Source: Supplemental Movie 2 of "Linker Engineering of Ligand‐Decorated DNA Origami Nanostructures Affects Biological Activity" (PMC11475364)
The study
The authors build flat rectangular DNA origami (70 × 100 nm by design), each with five biotinylated sites on its upper face for the protein streptavidin, and compare three ways of linking the biotin to the origami. They use atomic force microscopy and, separately, tests on cells.

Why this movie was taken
It is the example for the single-stranded linker (SL), one biotin per site on a flexible seven-thymine strand protruding from the origami. No cells are filmed. Origami were adsorbed on mica, covered with 200 nM streptavidin in buffer and scanned continuously by high-speed AFM, stated at 20 frames per second for about 105 s. There is no fluorescent marker; the colour scale is not explained, but probably shows height. Single panel, no printed clock, label or scale bar. Identification follows the caption number; the file numbering does not confirm it. The file's playback speed relative to real time is unknown.

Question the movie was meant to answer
What happens over time at the individual streptavidin sites on each origami?

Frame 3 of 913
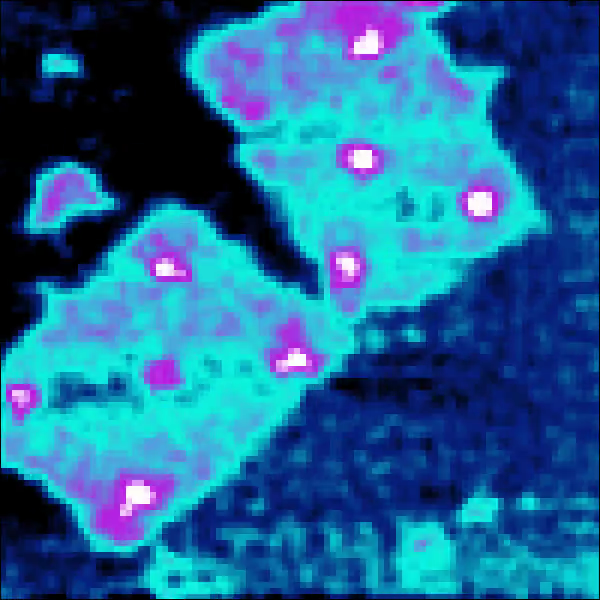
The system is two DNA origami rectangles, flat sheets of parallel helices held by staple strands and adsorbed on mica under buffer with free streptavidin. Streptavidin is a roughly 5 nm tetramer with four biotin pockets. Each site here offers only one biotin on a flexible seven-thymine tether, so a captured protein should be held through one pocket and could swing around its anchor. Biotin–streptavidin bonds in solution normally last hours to days, but the scanning tip pushes on the protein and may shorten that. Following each site over time tests whether it stays occupied, empties or refills from the 200 nM pool.

Loading is already well advanced. Taking the tallest signal as protein, both sheets show the five-spot pattern of four sites toward the corners and one central. The upper sheet carries tall peaks at four sites, while the one nearest its left corner is only slightly raised. On the lower sheet the corner sites are raised, the left one more weakly, and the centre is low. The two low sites may be empty or hold a protein that moved under the tip; one frame cannot tell. Some peaks are lopsided, which tether motion during line-by-line scanning could produce. The sheets touch at a corner, and the small patches on the mica are unidentified, perhaps adsorbed streptavidin or DNA fragments.

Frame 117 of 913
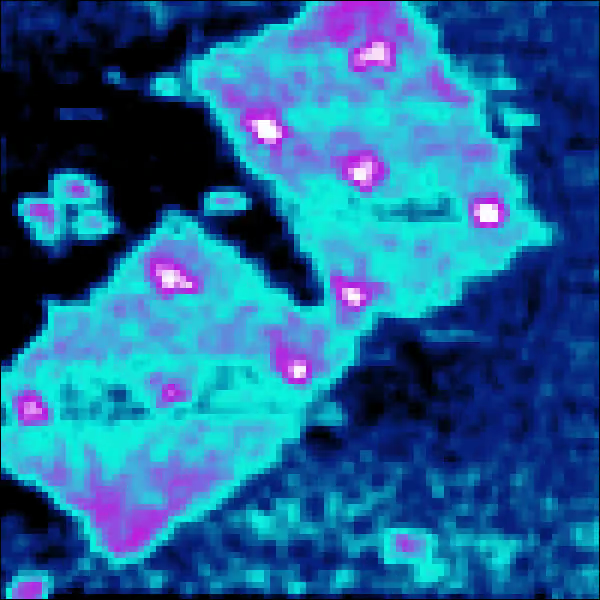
The sites now look dynamic: some lose protein while others regain it. On the upper sheet the left site is not filled once and for all; from the next frames it flickers between a tall peak and a low bump, then becomes more steadily tall. That fits a streptavidin present from the start and swinging on its thymine tether, or rapid exchange, better than one capture at an empty site. The contact-corner site weakens early, stays empty for a stretch and refills. The central site goes fully flat for about twenty frames late in the interval and then regains a tall peak. The lower sheet's bottom-corner site loses its peak early, near frame 25, and stays empty, while its centre changes from a weak bump to a mostly distinct peak.

Several losses this quickly are unlikely for undisturbed biotin–streptavidin bonds, so the tip probably helps pull proteins off; in another origami assay the scanning tip disrupted single-biotin streptavidin bonds even under gentle imaging (PMC7496922). Recovery fits rebinding from the 200 nM pool, though a tethered protein swept aside could mimic brief gaps. The bottom-corner biotin may simply be waiting, or may have been lost with its strand.

On the mica, small particles appear in changing places and one patch resolves into three lobes, consistent with loosely adsorbed streptavidin, though unproven.

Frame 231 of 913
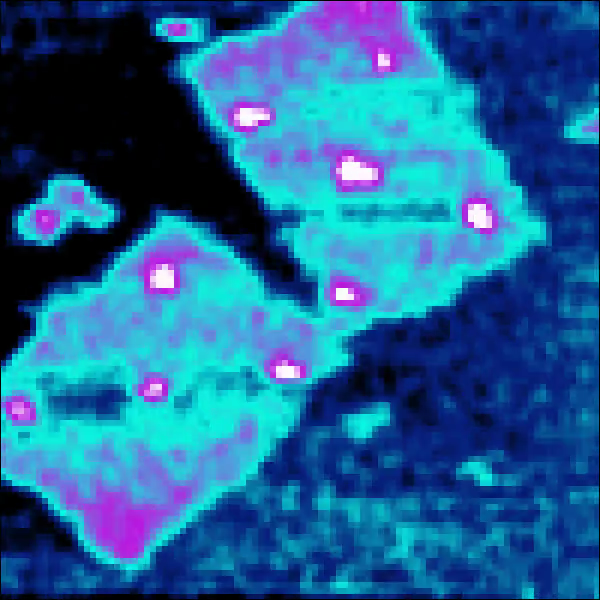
Streptavidin leaves and returns at three sites in this interval, although the sampled end state looks steady. The lower sheet's central site empties soon after frame 121, refills by 135 and then holds a tall peak. The same sheet's left site, still inside the view, empties for about forty frames and refills near 197. The upper sheet's contact-corner site also goes flat for about twenty frames and refills. All three biotins therefore survived. Gaps spanning many consecutive scans favour unbinding and recapture from solution, although a protein held aside on its tether could still return.

The upper sheet's other proteins stay, and the left one weakens, recovers and ends elongated. Swinging or tilting on the flexible seven-thymine tether, helped by the tip, could produce such fluctuations without unbinding. The bottom-corner site still shows no compact peak, which makes lost or inaccessible biotin more plausible.

On mica, the three-lobed patch compacts and opens again, suggesting a loosely adsorbed, mobile cluster of unknown identity.

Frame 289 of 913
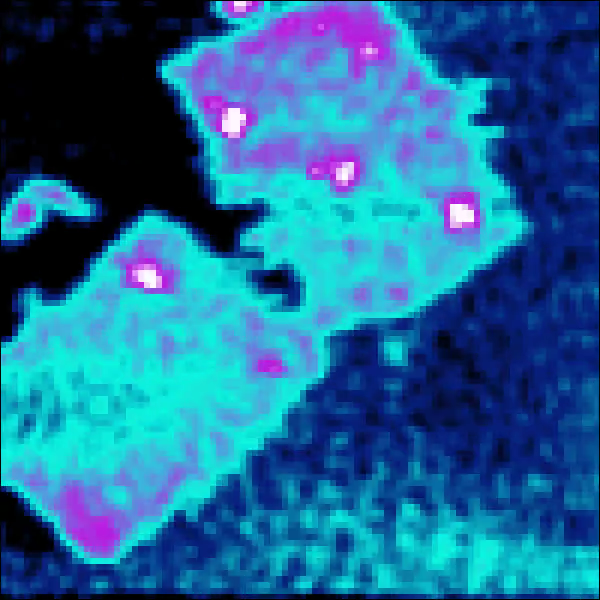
Streptavidin now leaves several sites in quick succession. The lower sheet's central and left proteins both hold until frame 279 and are gone in the next sampled scan. The upper sheet's contact-corner protein, weakening in steps, follows near 287, and the lower contact-flanking protein shrinks to a low bump at 289. Single-biotin bonds breaking on both sheets within about ten frames suggests a shared cause, such as a brief rise in tip force, though the force is not recorded and chance remains possible. The lower central and left sites lie in nearly the same scan lines, so the same tip passes may have struck both proteins. The last loss needs later frames for confirmation.

Other sites stay occupied: the upper sheet's left peak nearly disappears more than once but recovers, as expected for either a protein swinging on its thymine tether or quick rebinding.

The upper sheet's edge beside the contact shows a ragged gap in the final frame, so edge helices or staples may be disturbed by the tip. The contact-corner protein is already missing in the previous sampled frame, so the gap does not explain its loss. Small particles appear on nearby mica, but nothing identifies them as the released streptavidin.

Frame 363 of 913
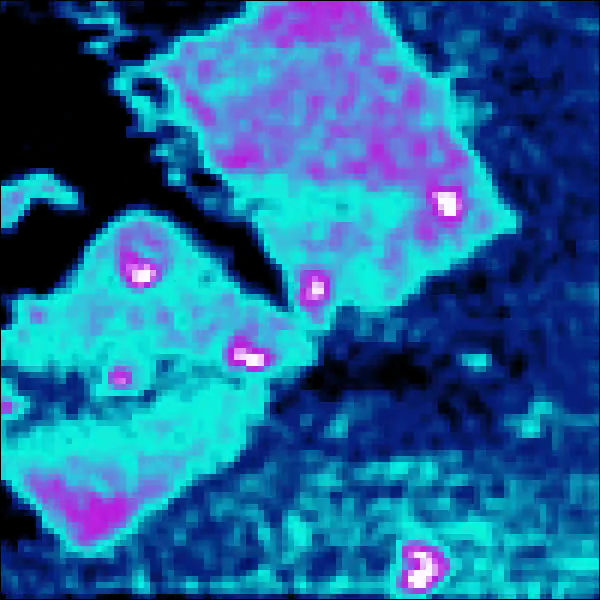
Streptavidin occupancy is being redistributed after a further run of losses. The upper sheet's top site empties near frame 297 and stays empty; the lower top-corner site empties at 299 and refills about twelve frames later. The lower central site regains a peak early, empties briefly and regains another. Both sites flanking the contact refill late, first on the upper sheet, then on the lower. Their biotins therefore survived, and rebinding from solution is likely, although a displaced tethered protein could also return. On the upper sheet the left site then empties near 353 and the centre near 359; both are still flat at the end. Its right site stays occupied throughout.

The earlier gap beside the contact closed quickly, so it was not lasting damage. Thread-like material appears along the upper sheet's left edge from about 333, ending as a loop, probably loosened DNA. It precedes the left site's loss, so tip damage to that side might have removed the biotin strand, but this is a guess. The dark slit in the lower sheet fades when the left-site protein is missing and returns with it, so it is probably a scan-line effect of imaging tall proteins rather than opening helices. Mobile particles appear on mica, and a tall one settles near the edge of view late in the interval; it may be streptavidin or an aggregate.

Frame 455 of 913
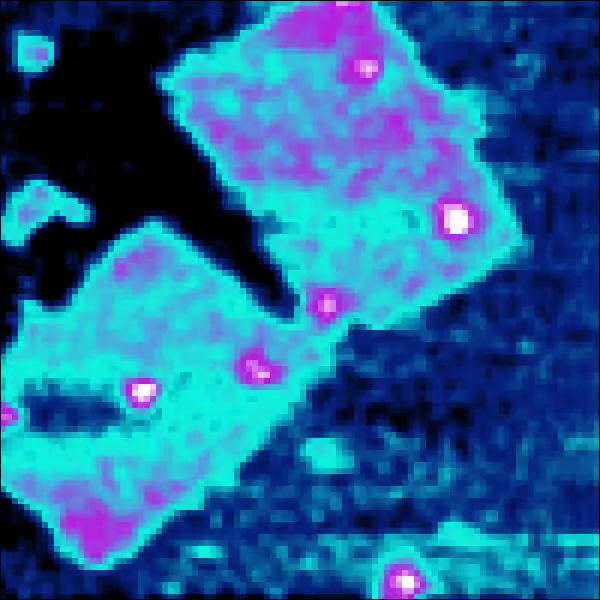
Streptavidin keeps exchanging at individual sites while the DNA sheets themselves hold together. The upper sheet's top site, empty since early in the last interval, regains a compact peak near frame 413 and keeps it, though lower by the end. Its biotin evidently survived more than a hundred frames of vacancy, and capture from solution is the likeliest explanation. The lower sheet's centre loses its peak near 395, stays flat for over forty frames, then refills and ends tall. The lower left site, at the edge of view, empties and refills within that time. The lower top-corner protein fluctuates in height, then is absent from the last few frames, a provisional loss. Both contact-flanking sites remain raised but vary, as tethered proteins might when moved by the tip, and the right site stays occupied.

The upper sheet's ragged left edge becomes sharp by mid-interval, so the fraying did not persist. Loose DNA may have settled back or been swept away; the nearby left site and the centre stay empty, leaving loss of their biotin strands possible. The lower slit nearly closes while the centre and left site are empty and returns with their proteins, again as expected for a scan-line effect rather than a weak spot in the sheet. The tall particle near the edge of view stays put on the mica, unlike most others.

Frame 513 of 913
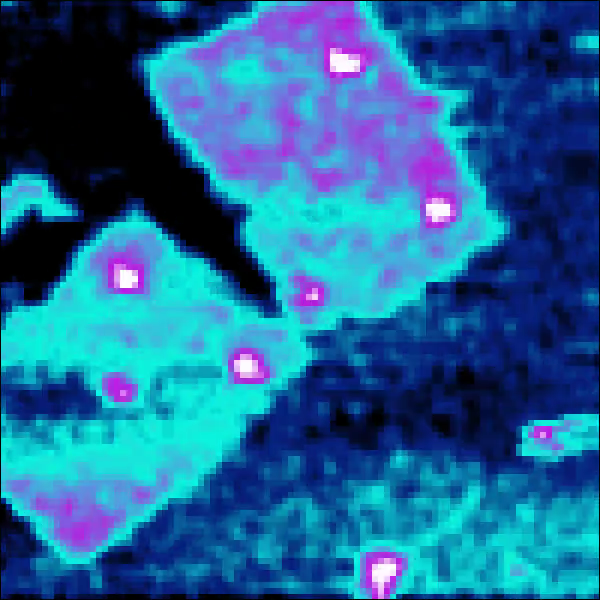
Streptavidin refills the lower sheet's top-corner site almost at once: the peak missing at the end of the last interval is back by the next sampled frame and persists, shifting in shape and height. Its biotin therefore survived. So short a gap fits either rebinding from solution or the original protein being swept aside on its thymine tether.

The lower central site is less stable. Its tall protein drops to a low, sometimes elongated bump, disappears for nearly twenty frames, then returns weakly at the end. The bump before the loss fits a protein being displaced on its tether before it unbinds. The slit beside it shallows when the left-site protein slips out of view or is missing and deepens when it reappears, so the slit is no evidence that loosened helices destabilised the central protein.

The other sites mostly hold: the upper sheet's top and right sites stay occupied, the top one at times taller and broader, while both contact-flanking proteins fluctuate. The upper left and central sites remain empty, making their losses more than momentary. On mica, one particle as tall as a bound streptavidin remains throughout near the edge of view, while another appears only briefly; both could be adsorbed protein, the first held more firmly.

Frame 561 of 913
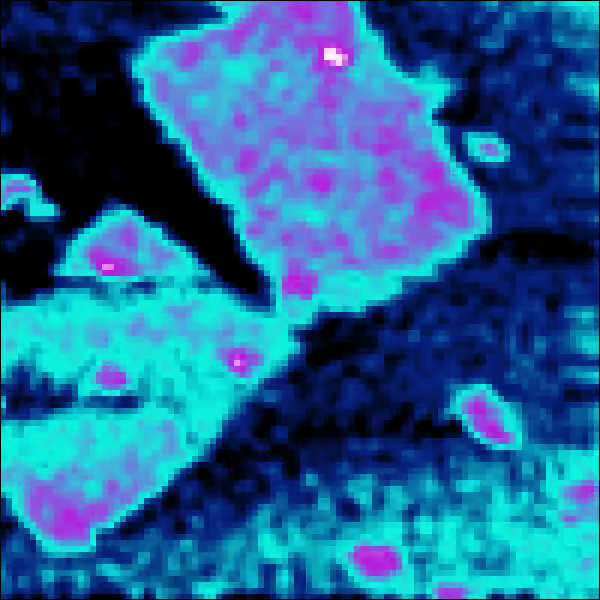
Streptavidin occupancy is mostly stable until the end, when the upper sheet's right site, among the steadiest so far, loses its compact peak. Its protein is still tall at frame 557, only a faint bump at 559 and absent at 561, so the change is abrupt and fits tip-assisted unbinding. The gap is still short, and the protein may have been pushed flat on its thymine tether. Proteins at the lower sheet's top-corner and contact-flanking sites also look lower at that moment, so a brief rise in tip force could explain part of the change.

Before this, the lower contact-flanking protein weakens and recovers, as in earlier intervals. The lower centre, only weakly occupied before, now keeps a low peak. The upper left and central sites show no refilling.

A narrow dark line under the lower top-corner protein appears in the final frame alone and runs along the scan direction, so a tracking error of the tip beside a tall protein is likelier than parted helices. An elongated particle appears on mica then too, broader than a bound streptavidin; nothing links it to the lost protein.

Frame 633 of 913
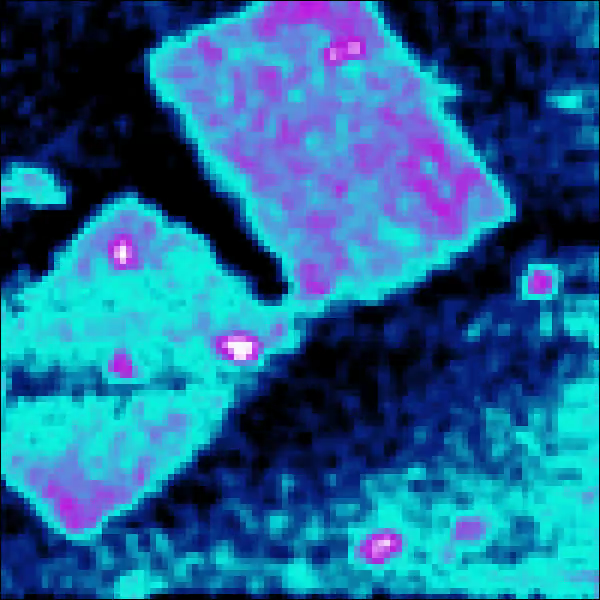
Streptavidin occupancy turns over at most sites, in a run of losses rather than all at once. The upper sheet's right site refills after about ten frames, so its earlier loss was brief and its biotin survived; it later shrinks and empties again near 623, provisionally. The lower contact-flanking site empties near 569 and refills within about fourteen frames, ending tall. The contact-corner site is flat from about 575 to 611 and then returns, low again at the end. The top site empties from about 597 to 617, refills, and ends as a low double peak. One protein swinging on its thymine tether during a scan could produce that split. The lower top-corner protein is the most persistent, but it too is missing for a moment near 601 before returning.

The longer gaps favour unbinding and recapture from solution over brief tilting, though displaced proteins could still return; the top-corner gap is short enough for either. The upper left and central sites remain empty.

The dark line under the top-corner protein is already gone in the next sampled frame, as expected for a scan-line effect rather than helix damage. On mica, most particles come and go while one stays near the same place, so adsorption strengths probably differ.

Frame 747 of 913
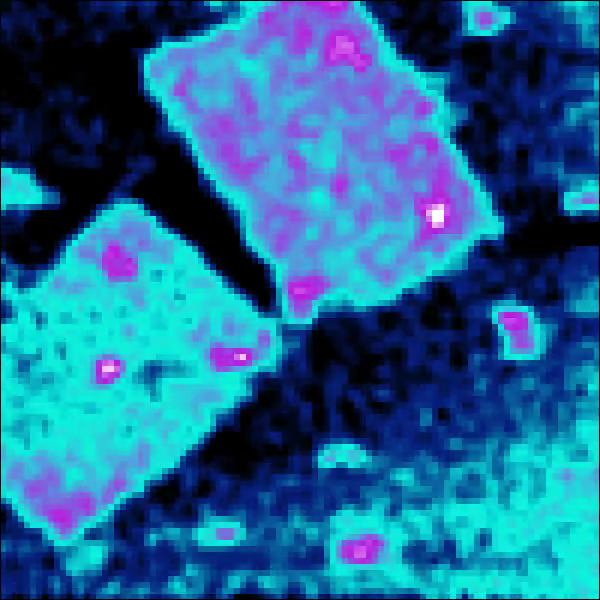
Streptavidin goes through a full cycle at the upper sheet's right site: a tall protein returns at once, stays for about forty frames, is absent for about as long, then reappears near 719 and is present to the end. Repeated recovery at the same spot shows that this biotin survives each loss. Tip-assisted unbinding followed by capture from the 200 nM pool is the likeliest explanation, though one protein swept aside on its tether and returning would look similar. The top site's double peak becomes compact, arguably one protein settling, then the site empties for about thirty frames, regains a compact peak near 739 and ends as a low, broad bump.

The lower sheet's proteins hold better. Its central site stays occupied and ends taller, apart from single-frame dips; the top-corner protein flattens repeatedly for a frame or two, recovers and ends low. Flattening this brief fits a protein pushed over on its tether. The upper left and central sites remain empty.

The lower slit fades midway and only a small pit is sometimes seen beside the centre; given its link to scan lines that cross tall proteins, this needs no opening or repair of the helices. A mica particle near the right corner shifts but stays nearby, as weak adsorption would allow.

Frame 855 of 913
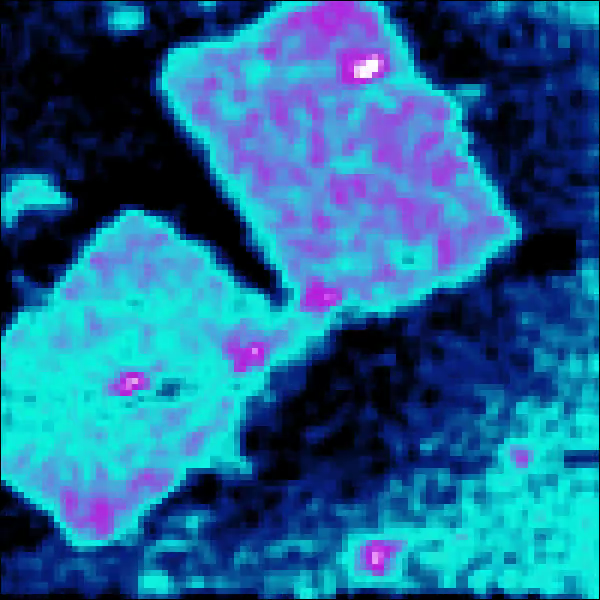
Streptavidin keeps cycling on and off its single-biotin sites. The upper sheet's right site empties near frame 763, refills near 789 with a tall protein and empties again near 845. The lower sheet's top-corner site empties for about fifteen frames, regains a tall protein, which flattens in steps, and empties again near 849. Both final losses are provisional. The lower central site also empties twice, each time for less than ten frames, so its biotin survives as well. The upper sheet's top protein is tall in the final frames, so a general rise in tip force or a blunted tip explains the last losses poorly. Unbinding, probably tip-assisted, followed by recapture from solution remains likeliest for the longer gaps; the short central gaps could equally be a protein swept aside and returning.

The top site stays occupied but its protein varies in height from scan to scan. The lower contact-flanking site stays occupied too, while the contact-corner protein is almost flat from about 763 to 785, recovers and changes shape, as tether motion or exchange could produce.

The upper left and central sites remain empty. A small pit beside the lower centre comes and goes, and the sheet's contact-side edge ends stepped with a small projection, perhaps loosened DNA or an adsorbed particle.

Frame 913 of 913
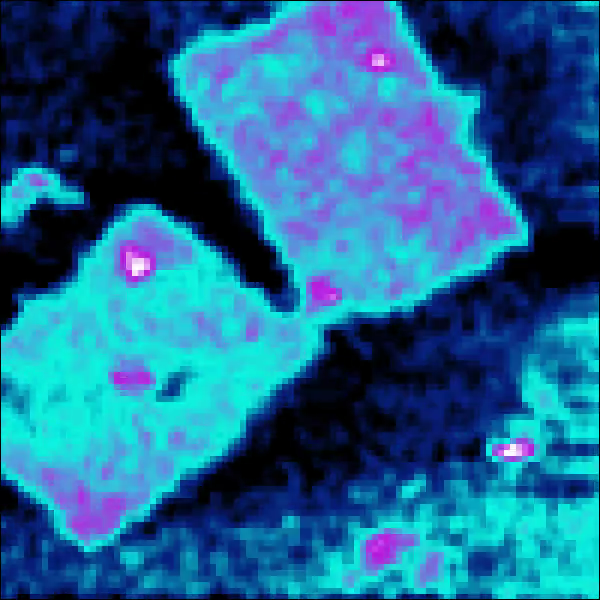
Streptavidin is still exchanging as the movie ends. On the lower sheet, the top-corner site refills by the next sampled frame and stays occupied, so its biotin survived. The contact-flanking protein grows tall, smears sideways, recovers, then is missing from the last two samples. That sequence suggests a protein swinging on its thymine tether before tip-assisted unbinding. The central protein stays but ends low and broad. On the upper sheet, the top site empties midway and refills, the contact-corner protein persists, and the right site does not recover within view.

The stepped edge straightens at once, so it was not lasting damage. The tall mica particle in the last frame could be adsorbed streptavidin, but nothing ties it to a lost protein.

Over the movie, many single-biotin sites empty and refill repeatedly, probably through forced release and recapture from solution. The upper left and central sites stay empty after losing their proteins, and the lower bottom-corner site never regains a compact peak; their biotin strands may be lost or inaccessible.

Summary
Each biotin, on a flexible seven-thymine tether, can hold one streptavidin through one pocket. The scanning tip probably helps pull proteins off, and the 200 nM pool can supply replacements. Times are frame numbers because real frame timing is uncertain.

All ten visible sites carried some protein in the first frames. The lower bottom-corner site lost its protein near frame 25 and never regained a compact peak; the upper contact-corner and central sites emptied and refilled by 117. The lower central, lower left and contact-corner sites each emptied and refilled again by 231. Six sites on both sheets then lost protein between about 281 and 299. Five of these refilled within about sixty frames and the upper top site near 413. The upper left and central sites emptied near 353 and 359, and neither refilled. From 455 to 913 the upper top, right and contact-corner sites and the lower top-corner, central and contact-flanking sites lost and regained protein. At 913 the upper right and lower contact-flanking sites were empty as well. Of nine sites followed to the end, about 7.7 were occupied on average before 231 and 4.8 after 747. Both DNA sheets stayed largely intact despite frayed edges.

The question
The movie answers largely. Individual sites switch repeatedly between occupied and empty. Of the nine sites, six still recovered late in the movie; three ended persistently empty, although the upper central one had recovered once before. The lower left site also emptied and refilled several times before drifting out of view. Frames 3, 289, 513, 633 and 913 show the redistribution. Most events are out of step between neighbours, but the losses at 281 to 299 are bunched more than expected from unrelated sites. Unbinding and recapture is likeliest for long gaps, but a protein swinging aside and returning could mimic short ones. In the study's movie of the BL linker, all five sites of one origami stayed occupied in every sampled scan, so the cycling is not inevitable under high-speed AFM and probably reflects the single-biotin attachment, if scan forces were similar. In another origami assay, single-biotin bonds broke about four orders of magnitude faster under the tip than in bulk, while two-biotin sites held better (PMC7496922). Unknown tip force and timing leave rates and cause unresolved here.

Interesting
1. Three sites stayed empty while neighbours refilled. Their biotin strands may have been pulled out; the upper left and central sites were lost while thread-like material lay along that sheet's edge, between about 333 and 410. Alternatively the tether may have folded and hidden its biotin, as proposed for a similar assay (PMC7496922). The vacancy is certain for this movie; the cause is a guess. Fluorescently labelled biotin strands, imaged before and after scanning at different forces, would test strand loss.

2. Six proteins on both sheets left within about twenty frames near 290, two of them, in nearly the same scan lines, in the same sampled scan. A short rise in tip force may have broken several bonds together. The bunching is moderately certain, its cause is not. Recording the force while scanning would test it. The slit beside the lower centre is not good evidence of helix damage: it shallowed when the proteins in its scan lines were missing and returned with them.

3. Most particles on mica came and went, but one as tall as bound streptavidin stayed at one place from about 359 to the end. They may be weakly adsorbed streptavidin forming a local reservoir. Their differing mobility is clear, their identity is not. Imaging without streptavidin, with labelled streptavidin, and after washout would test identity and whether sites still refill.

